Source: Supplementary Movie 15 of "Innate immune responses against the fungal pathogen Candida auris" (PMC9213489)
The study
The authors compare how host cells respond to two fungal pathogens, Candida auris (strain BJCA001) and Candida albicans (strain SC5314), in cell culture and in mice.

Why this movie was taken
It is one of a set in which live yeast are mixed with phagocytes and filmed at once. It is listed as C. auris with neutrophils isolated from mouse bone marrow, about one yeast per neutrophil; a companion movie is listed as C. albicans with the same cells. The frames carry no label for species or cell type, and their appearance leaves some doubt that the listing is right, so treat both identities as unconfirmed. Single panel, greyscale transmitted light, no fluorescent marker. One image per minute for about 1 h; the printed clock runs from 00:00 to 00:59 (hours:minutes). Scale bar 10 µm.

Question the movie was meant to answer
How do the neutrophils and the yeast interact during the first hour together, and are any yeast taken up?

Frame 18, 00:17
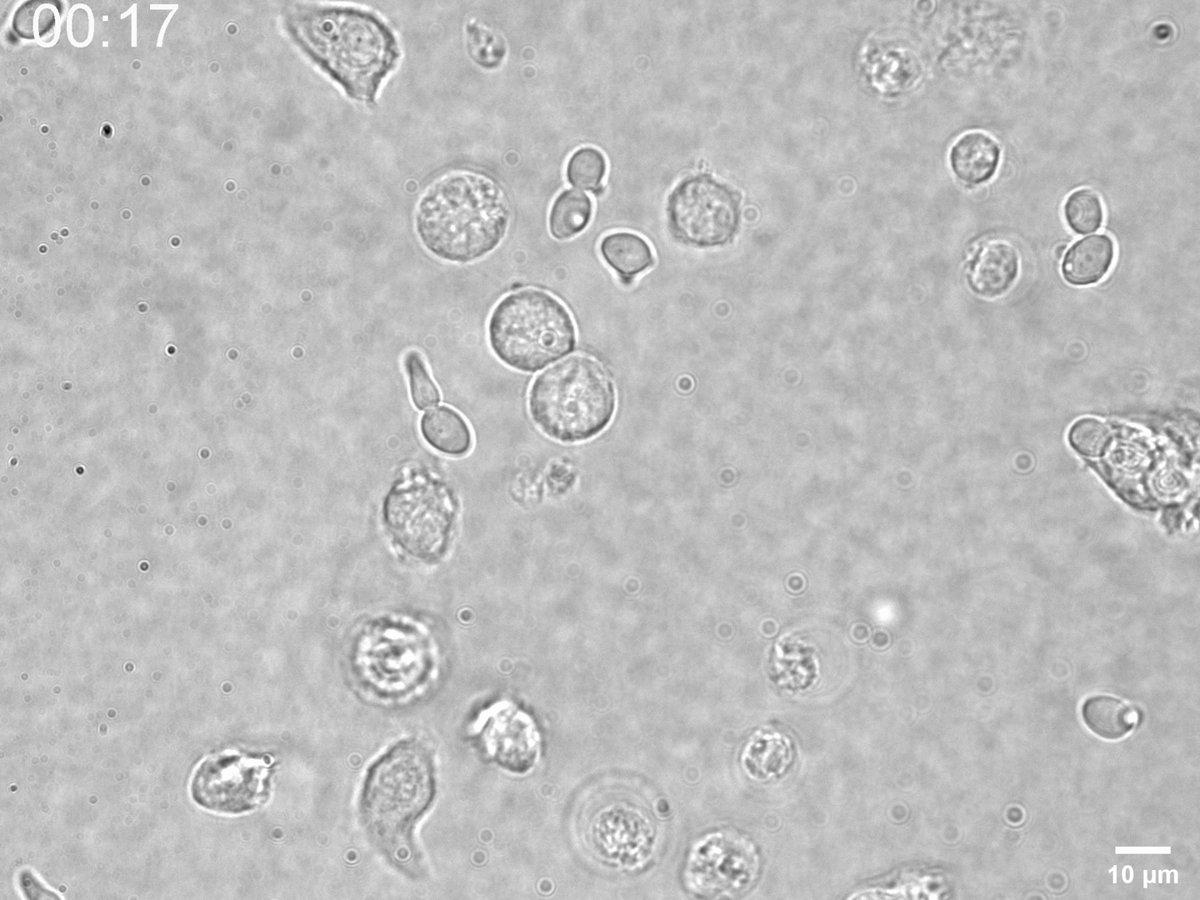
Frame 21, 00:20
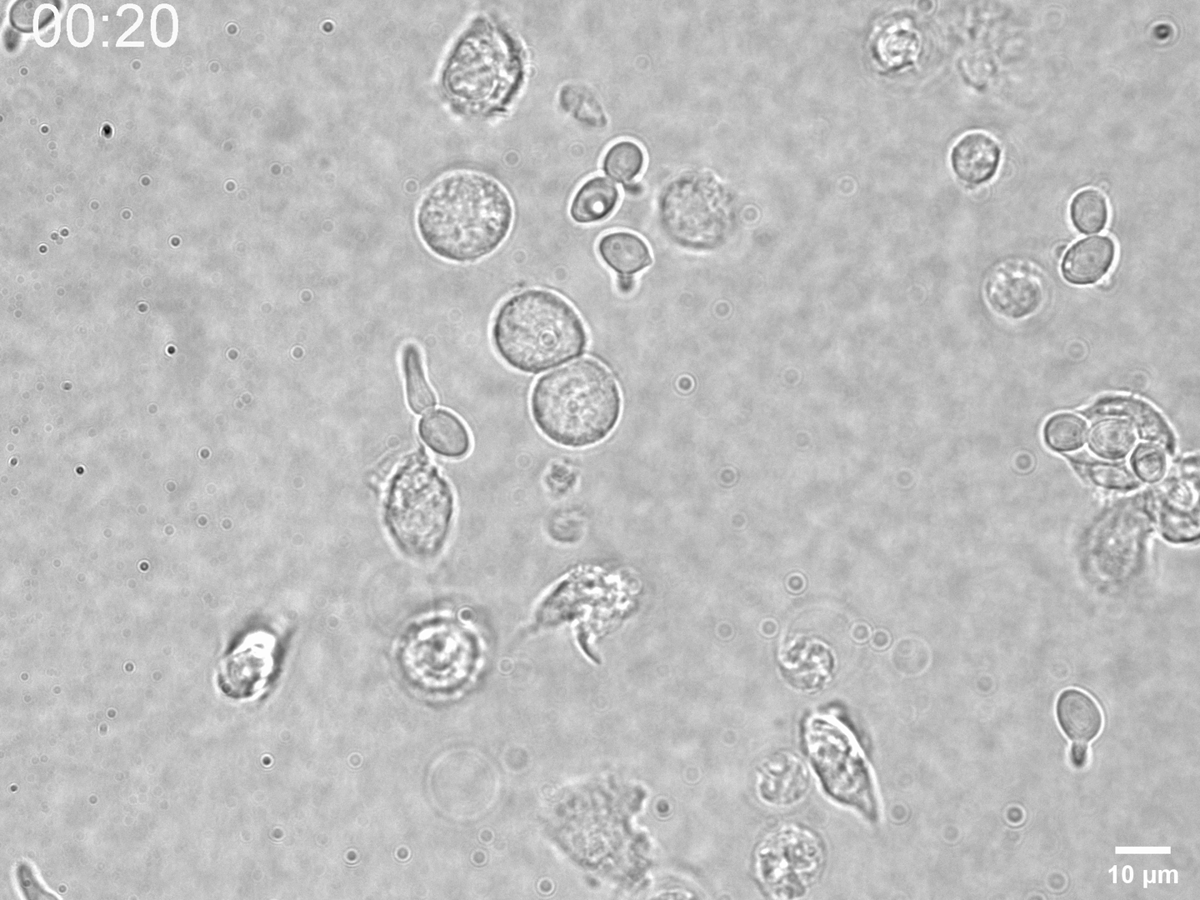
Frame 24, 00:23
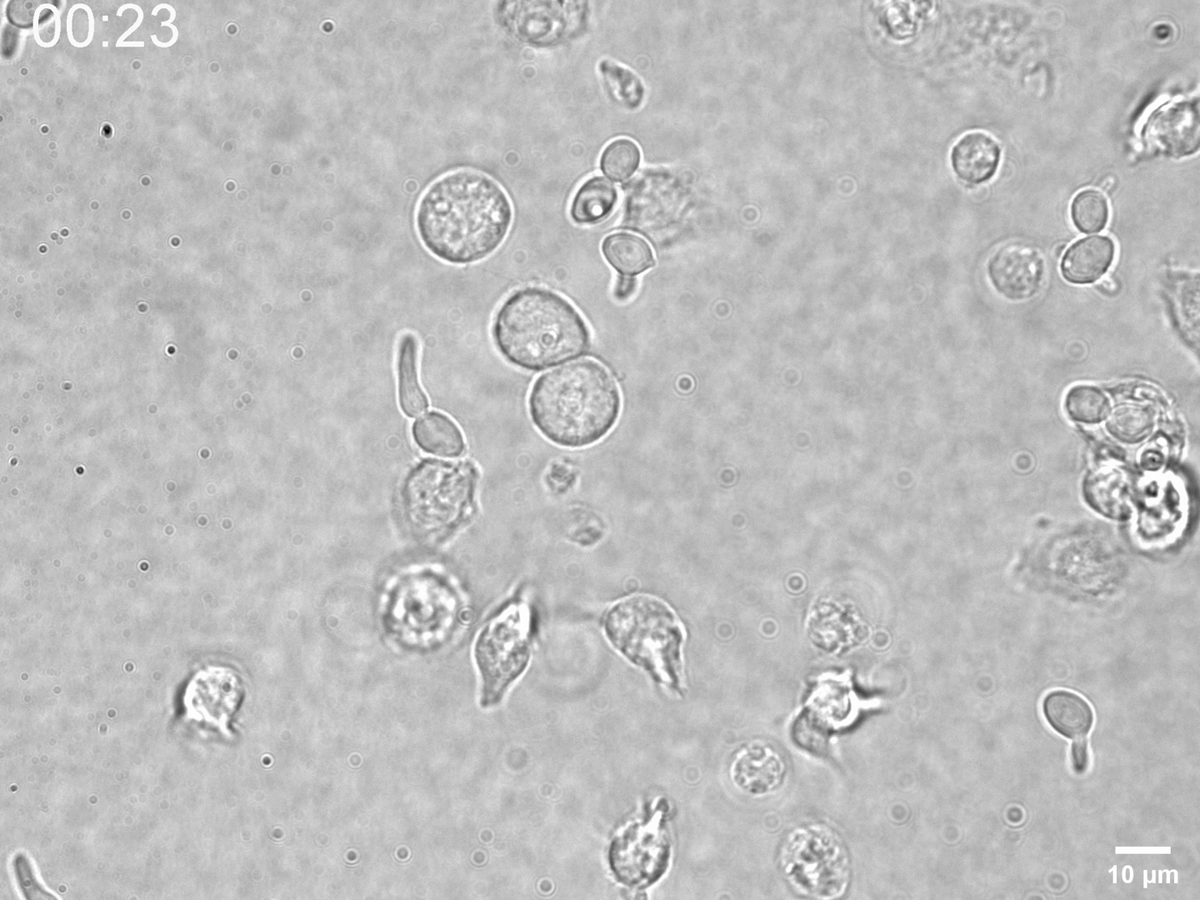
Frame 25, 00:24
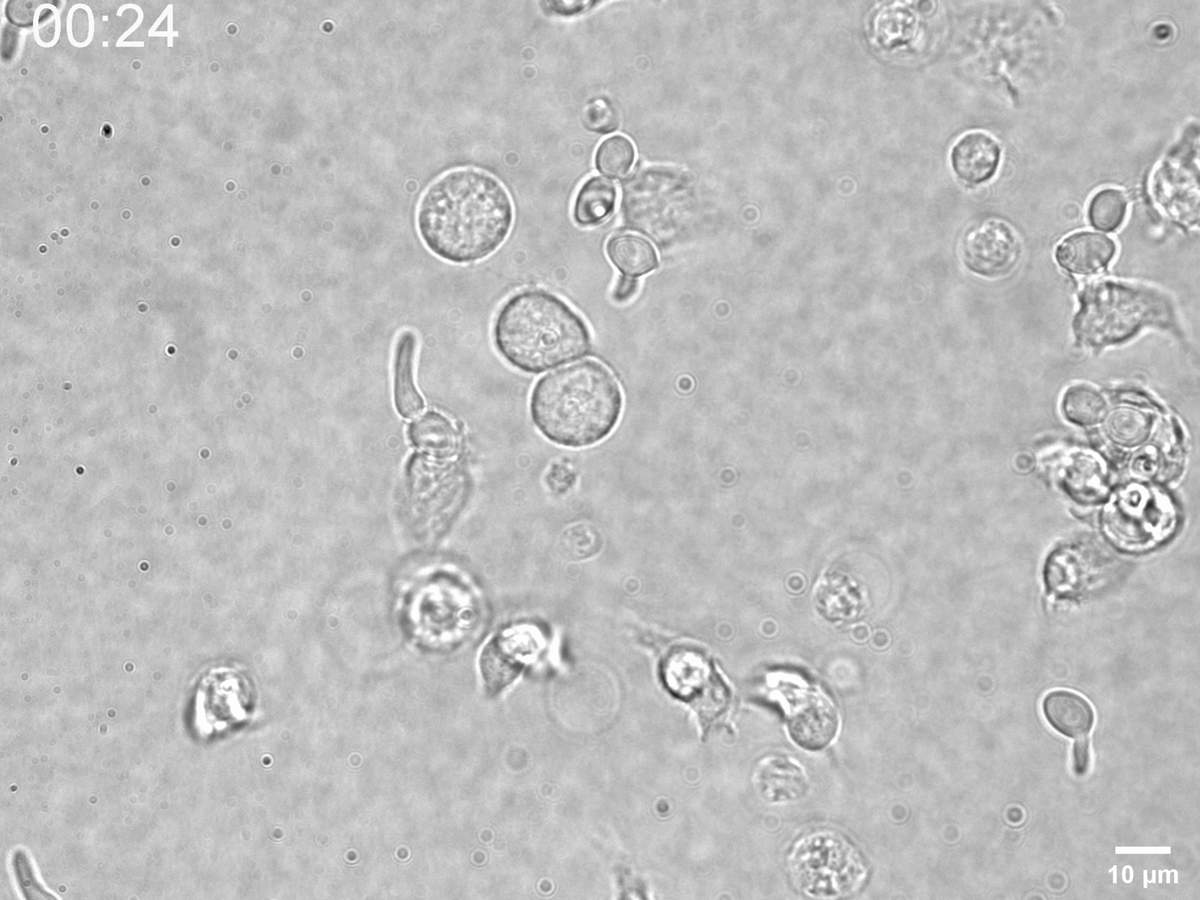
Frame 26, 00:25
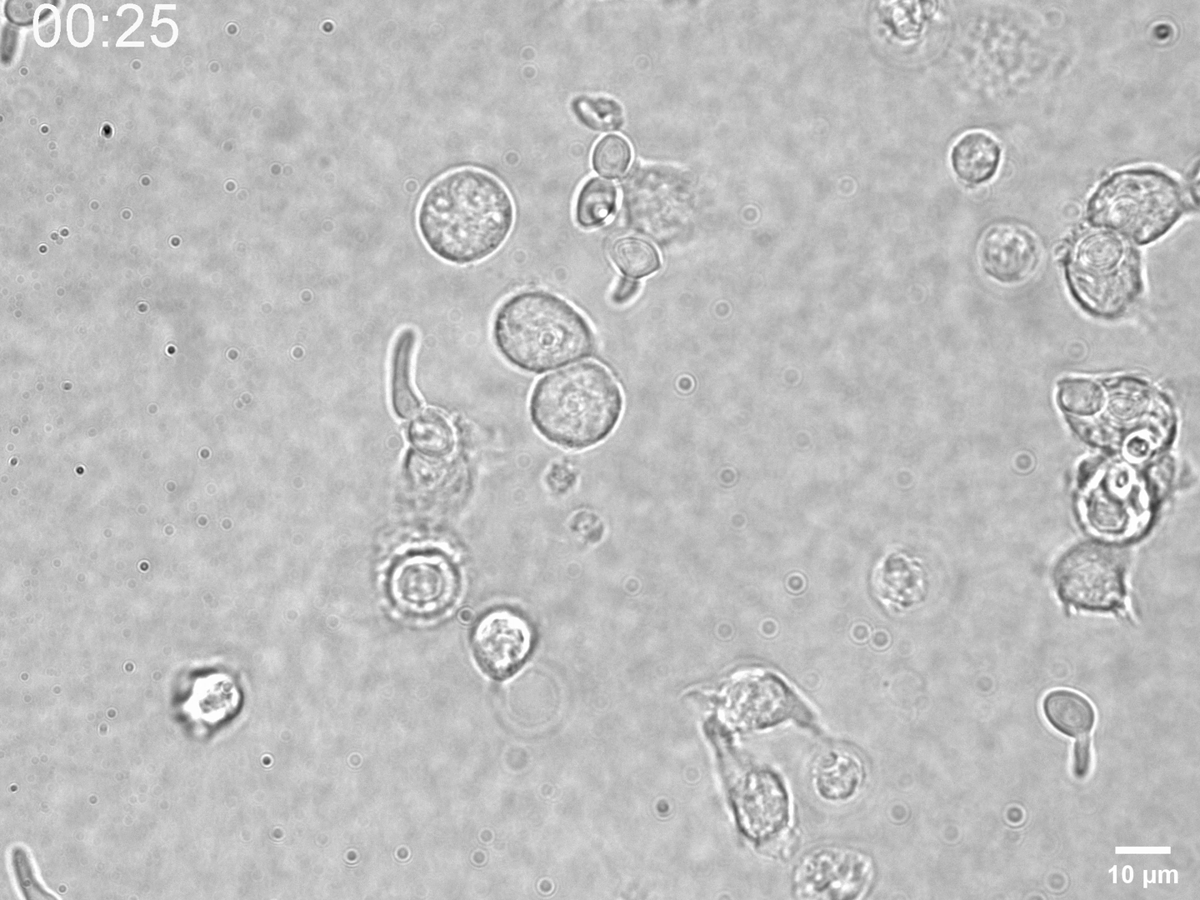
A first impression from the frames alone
Germ-tube-forming fungus in a movie listed as Candida auris. Seen: several yeast produce narrow tubes within the hour, some almost parallel-sided, and cells are large (up to about 9 µm). Known: C. auris is described as yeast or pseudohyphal without true hyphae (PMC6384714), while C. albicans readily makes germ tubes in warm medium. Inference: the label is probably wrong or exchanged with the companion movie; otherwise this would be rare filamentation worth reporting. Either way, conclusions about species differences drawn from this movie need checking.

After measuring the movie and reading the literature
Paired yeast movies appear to have swapped labels
Yeasts in a movie listed as Candida auris grow tubes like those of Candida albicans, and the paper's own figure shows the companion movie as C. auris, so the two movie names have very probably been exchanged.

What could not be tested comes first: there were no acquisition records, genotypes or fungus-only cultures, and Movie 15 itself could not be matched to a figure panel. Its identity rests on its tubes and on its partner movie.

The tubes are real. At least four yeasts form them. The one measured lengthens from 26 to 95 px over 21 minutes (r2 0.998), staying 13-18 px wide. Focus changes, debris or a passing phagocyte would not do this. A second tube grows from an existing bud and keeps its neck, so it is less diagnostic alone.

In sampled frames the other movies show the reverse of their names. Movies 11 and 17, listed as C. auris with mouse macrophages and human neutrophils, contain tube-forming yeast. Movies 12, 16 and 18, listed as C. albicans, contain oval yeast that bud and form short chains.

The decisive evidence is in the paper. Host cells in the still pictures form patterns that recur in movie frames. The Fig. 2i panels labelled BJCA001 (C. auris) at 30 and 60 minutes are the field of Movie 16, with residuals of 3.3 and 1.5 figure pixels against about 20 for the next assignment. Fig. 2f BJCA001 is Movie 12; Fig. 2f SC5314 fits Movie 11 less tightly. Supp. Fig. 6g BJCA001 is Movie 18. So four of six movies match a panel of the other species. The landmarks were chosen by eye, and the corresponding fit for Movie 17 failed. The Fig. 2i SC5314 panel is a different field from Movie 15.

Figures and list contradict each other: that is seen. That the list is the wrong one is inferred. C. albicans forms germ tubes in warm medium within an hour (established), whereas filamentation reported for BJCA001 follows animal passage and days at 25 °C. Earlier work also found that neutrophils engage C. albicans and largely ignore C. auris, which agrees with the figures.

Two measurements weaken side arguments. Yeasts in Movies 15 and 16 are equally long (9.6 and 9.2 µm) and differ in width (7.5 and 5.4 µm, few cells), so length is not evidence of species. Tube growth of 0.61 µm/min and the large cells suggest that the printed bar may be wrong, but this was not tested.

The biology is ordinary and already in the paper's figures. The use is curatorial: reusing these movies by listed name would probably reverse the species contrast. Whether the published counts followed the figure labels was not tested.

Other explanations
1) Genuine rapid filamentation by C. auris BJCA001 (about 2%). For: this strain has filamentation-competent and filamentous types (PMC6258701). Against: those are described after animal passage and days at 25 °C; here cells from 30 °C culture form tubes within about 20-40 min, and the figures would have to be wrong too. Not tested by genotype. 2) Movie list right and figure panels wrong (about 2%): needs a rapid tube response in C. auris and none in SC5314 with three kinds of phagocyte. 3) Mixed or contaminated culture (about 1%): would not reverse in three pairs; not tested genetically. 4) Optical artefact or phagocyte extension (under 1%): steady linear growth of a nearly uniform tube is against it. Side point, cell size as proof of species: not supported as stated, since lengths are equal in Movies 15 and 16. The bar may belong to x63 while images are x100 (both in Methods), giving 0.38 µm/min and cells near 6 µm; this is an untested guess.

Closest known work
Nearest: PMC9213489 (source, opened), whose figures already show SC5314 forming tubes beside neutrophils; what is left as new is only the contradiction between its figures and its movie list. PMC6258701 (opened in passages): BJCA001 filamentation after mammalian passage and growth at 25 °C for days; same strains, different conditions and time scale. PMC6106086 (opened in passages): human neutrophils engage C. albicans and largely ignore C. auris; agrees with the figure labels, does not address tubes. Abstract only: PMC7067593 (C. auris pseudohyphae after genotoxic stress), PMC11257696 and PMC8664941 (filament-competent mutants), PMC8053999 (macrophages fold C. albicans hyphae).

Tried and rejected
Automatic segmentation found too few yeasts and was dropped. Seeded ellipse fits failed in Movies 11 and 12 (the one returned fit was wrong), two seeds missed in Movies 16 and 18, and two Movie 17 fits that included buds were excluded; the x63/x100 idea therefore rests only on the look of the montage. The Supp. Fig. 6g SC5314 to Movie 17 fit failed (rms 20 px), perhaps from wrong correspondences, and is not counted. Fig. 2i SC5314 did not match Movie 15 by eye. A folder other13 existed in the sandbox for a movie I had not opened; it was not used. Movies 1-10, 13 and 14 were not examined, so nothing is claimed about them.

